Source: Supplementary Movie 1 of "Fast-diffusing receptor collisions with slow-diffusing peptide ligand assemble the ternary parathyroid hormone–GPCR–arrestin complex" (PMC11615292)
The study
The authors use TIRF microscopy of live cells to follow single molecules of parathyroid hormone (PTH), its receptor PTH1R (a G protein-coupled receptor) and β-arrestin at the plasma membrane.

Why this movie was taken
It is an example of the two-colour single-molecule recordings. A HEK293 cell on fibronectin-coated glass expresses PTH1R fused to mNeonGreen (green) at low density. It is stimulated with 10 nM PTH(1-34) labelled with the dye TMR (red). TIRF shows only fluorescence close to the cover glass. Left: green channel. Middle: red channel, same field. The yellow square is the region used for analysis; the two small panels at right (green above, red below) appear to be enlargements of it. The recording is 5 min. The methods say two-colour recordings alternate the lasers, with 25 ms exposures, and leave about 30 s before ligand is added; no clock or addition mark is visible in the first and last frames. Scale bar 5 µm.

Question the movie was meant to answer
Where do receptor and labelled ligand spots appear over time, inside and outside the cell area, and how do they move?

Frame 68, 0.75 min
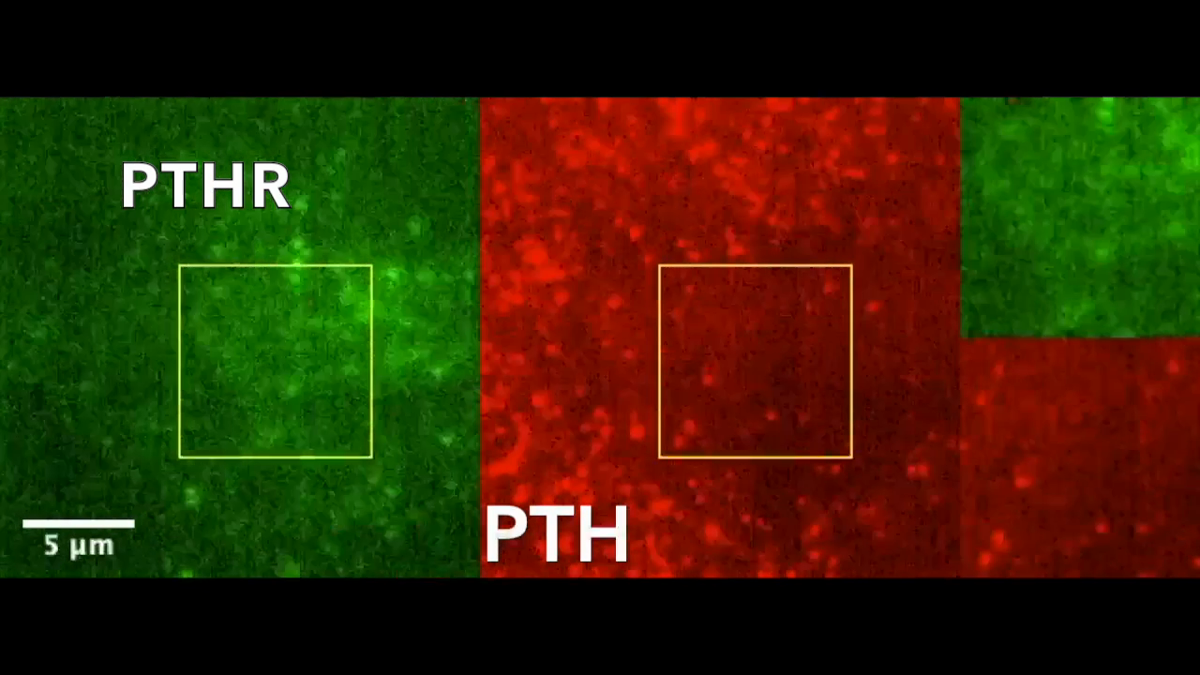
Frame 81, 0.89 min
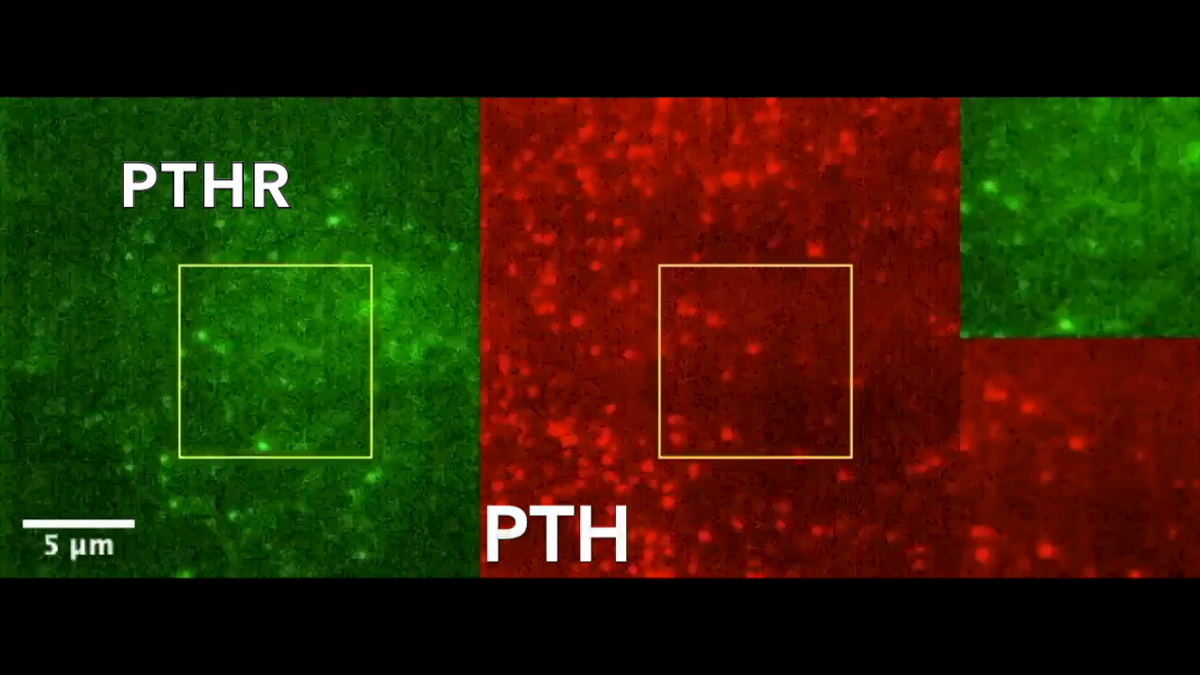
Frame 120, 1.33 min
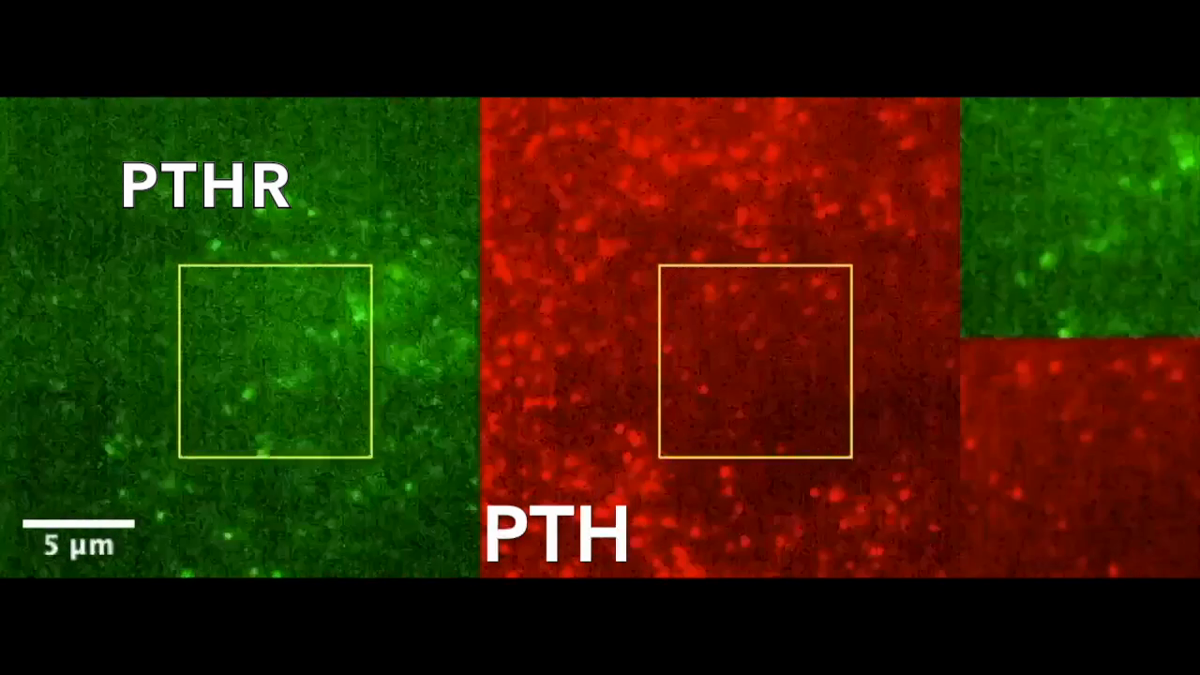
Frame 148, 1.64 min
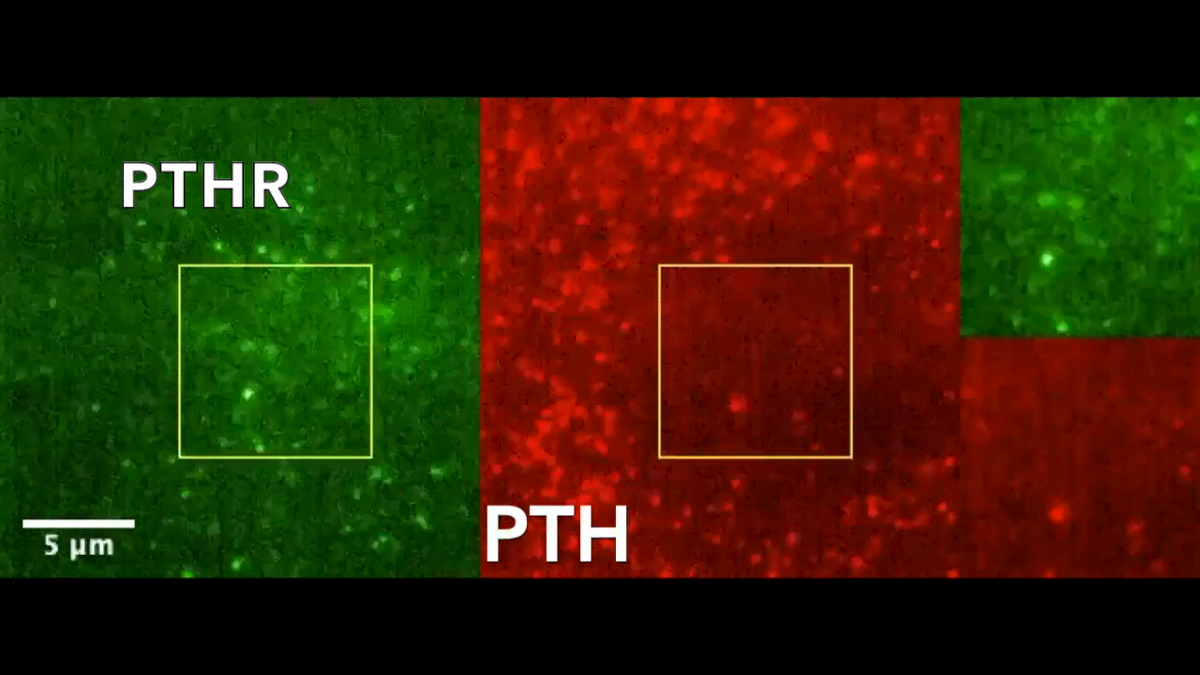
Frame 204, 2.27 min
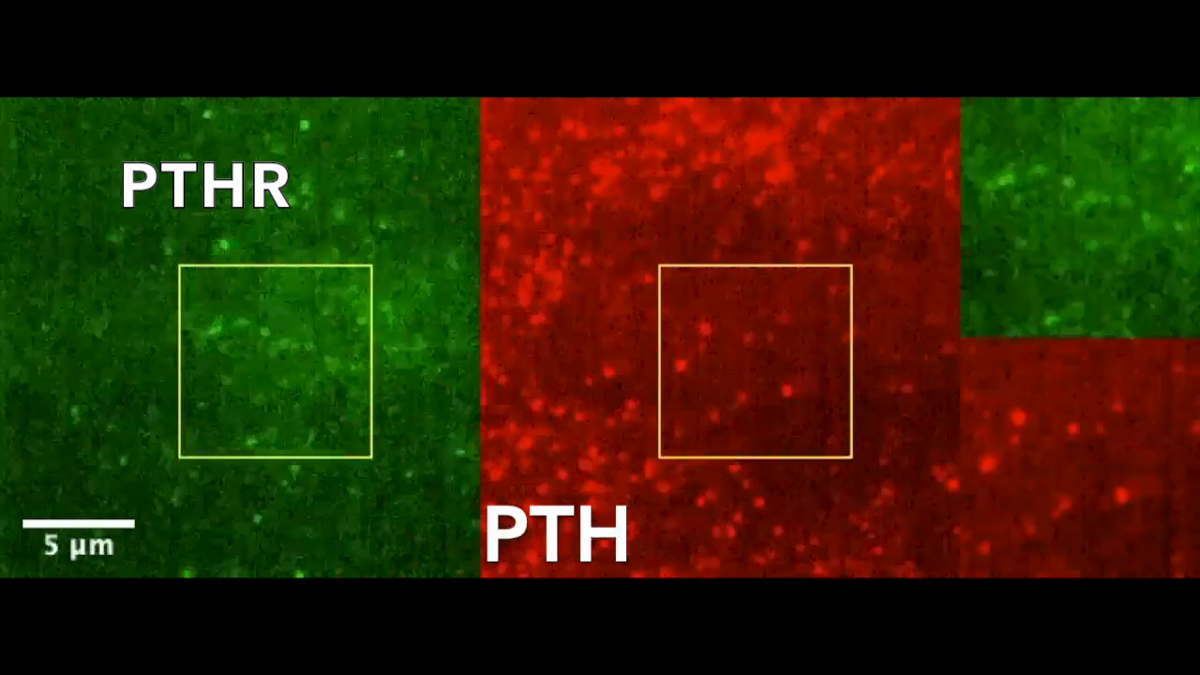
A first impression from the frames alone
Hormone under the cell is as static as hormone on glass, which is odd for peptide in a fluid membrane. Seen, from the notes: about half of the hormone spots recur in place after 0.7 s both outside and beneath the cell, and a quarter remain after 4 s beneath it, without detectable sliding. Most PTH1R spots do not recur in place. Established: peptide dissolved in a fluid lipid bilayer would usually diffuse quickly. Inference: hormone beneath the cell may sit on fibronectin-coated glass in the cleft, or on an immobile cell-surface partner such as matrix or glycosaminoglycan, rather than in the lipid. This changes what a receptor-hormone encounter means: a substrate reservoir feeding receptors is different from membrane-guided delivery. Fast membrane-bound peptide would be smeared or lost at 0.7 s spacing, so a mobile pool may be invisible here.

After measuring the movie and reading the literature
Hormone under the cell barely moves, as published
In one example cell, about half of the labelled parathyroid hormone spots beneath it are still in place 0.67 s later, as on bare glass, but the source paper already reports and debates this, and the movie cannot tell whether they sit on the cell coat or on the glass.

The movie cannot say what holds the hormone. The tests that could are raw fast data, passivated glass and treated cells, and none can be run on it. What it shows, in one cell, is that the hormone stays put.

After the labelled hormone arrives, 51% of 1226 red spot sightings in the square under the cell are in the same place 0.67 s later, 33% after 2 s and 20% after 4 s, against 1% by chance. Glass and the cell periphery give similar fractions. The square is almost empty before hormone. Receptor spots in the same file recur 14% of the time (chance 4%), so compression alone does not freeze everything.

Isolated spots that can be found again (492 of 884) shift by a median of 49 nm, and 4.5% exceed 137 nm. Synthetic spots show that the paper's filtered average would give 121 nm and 42%. Some results go against a plain 'static' reading. The 44% not found again could include fast hormone. Displacement grows slightly, to 62 nm at 4 s. Glass spots shift more than under-cell spots; this shrinks as the glass thins, probably reflecting crowding, but does not vanish (53 against 42 nm). Receptor-free spots are as static as the rest (52% of 1136), so receptor capture is not the main cause.

Equal dwell on glass and under the cell means little, because the dye half-life is 0.25 s (fast) to 1.55 s (slow) in fixed cells.

The source paper is about exactly this. It compares glass, receptor-free and receptor-bearing cells, repeats the measurement on the upper membrane and by FRAP away from the glass, removes hyaluronan, and proposes that receptors diffuse into hormone held by the cell coat. Reviewers pressed the glass-in-the-cleft alternative and noted that the flipped upper membrane is again pressed on glass. Independent work found fibronectin a poor block when cells are present, and FGF2 similarly confined by heparan sulfate.

I infer a mixture of coat-held and glass-held hormone, about 60% likely; the proportions are untested. One point stays open. The authors discard spots slower than a glass-based threshold, while unfiltered spots in their example cell look glass-like. Whether the published difference depends on that filter needs raw data. The finding itself is already published.

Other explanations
1. Nearly all under-cell spots in this cell are on the glass (about 20%). For: similar displacement; a reviewer's estimate that a large share of immobile traces is surface-stuck; fibronectin did not significantly lower nonspecific binding with cells present (PMC3458086). Against: hyaluronidase, confocal FRAP and top-membrane data from other cells.
2. Nearly all are on the cell coat (about 15%). For: hyaluronidase, binding to mock cells. Against: fibronectin alone binds strongly.
3. Hormone held by immobilised receptors: not the main cause of the detected spots. 3.6% of 1227 red spots lie within 220 nm of a detected green spot (2.2% by time-shift), and receptor-free spots are just as static. Bleached or undetected receptors are not tested.
4. Fast lipid-dissolved hormone missed at 0.67 s sampling: not excluded. Injected MSD 0.24 relinks only 38%, and 44% of real spots are lost. The authors' FRAP leaves about 20% mobile.
5. Codec or repeated frames: no duplicated frames, and receptors in the same file move. A codec bias on small steps is untested.

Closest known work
- PMC11615292 (source, opened) is the nearest: same result, same candidate explanations, with controls. It claims a measurable mobility difference from glass after filtering. What is left as new is only the unfiltered inside/outside comparison in this one example cell.
- PMC3458086 (opened, passages): nonspecific ligand binding to coverslips distorts single-molecule tracking; fibronectin was ineffective with cells present, and discarding immobile molecules is no cure. Same artefact; different ligands (EGF, Affibodies).
- PMC3398970 (opened, passages): FGF2 held by heparan sulfate on living cells is confined about 83% of the time, with escapes. Same kind of coat retention; different ligand and sugar.
- PMC4821244 (listing only): several FGFs in fixed cells.
- PMC9437850 (listing only): PTHrP 1-141 signalling.

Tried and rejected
- Dwell time to tell glass from cell: equal, but limited by dye lifetime.
- Bright object at the bottom edge as a position standard: too dim.
- Higher glass displacement as real motion: it falls as glass thins over time, which suggests crowding. Stricter isolation at high density did not remove it, and a small excess over the square remains (53 vs 42 nm), so crowding is likely but not proved.
- Lower density under the cell as proof of less glass binding: reduced access would give the same.
- Receptor capture as the main cause.
- Not run: codec simulation; injection covered decoded frames only. The first attempt on Movie 3 ran out of memory and was repeated.

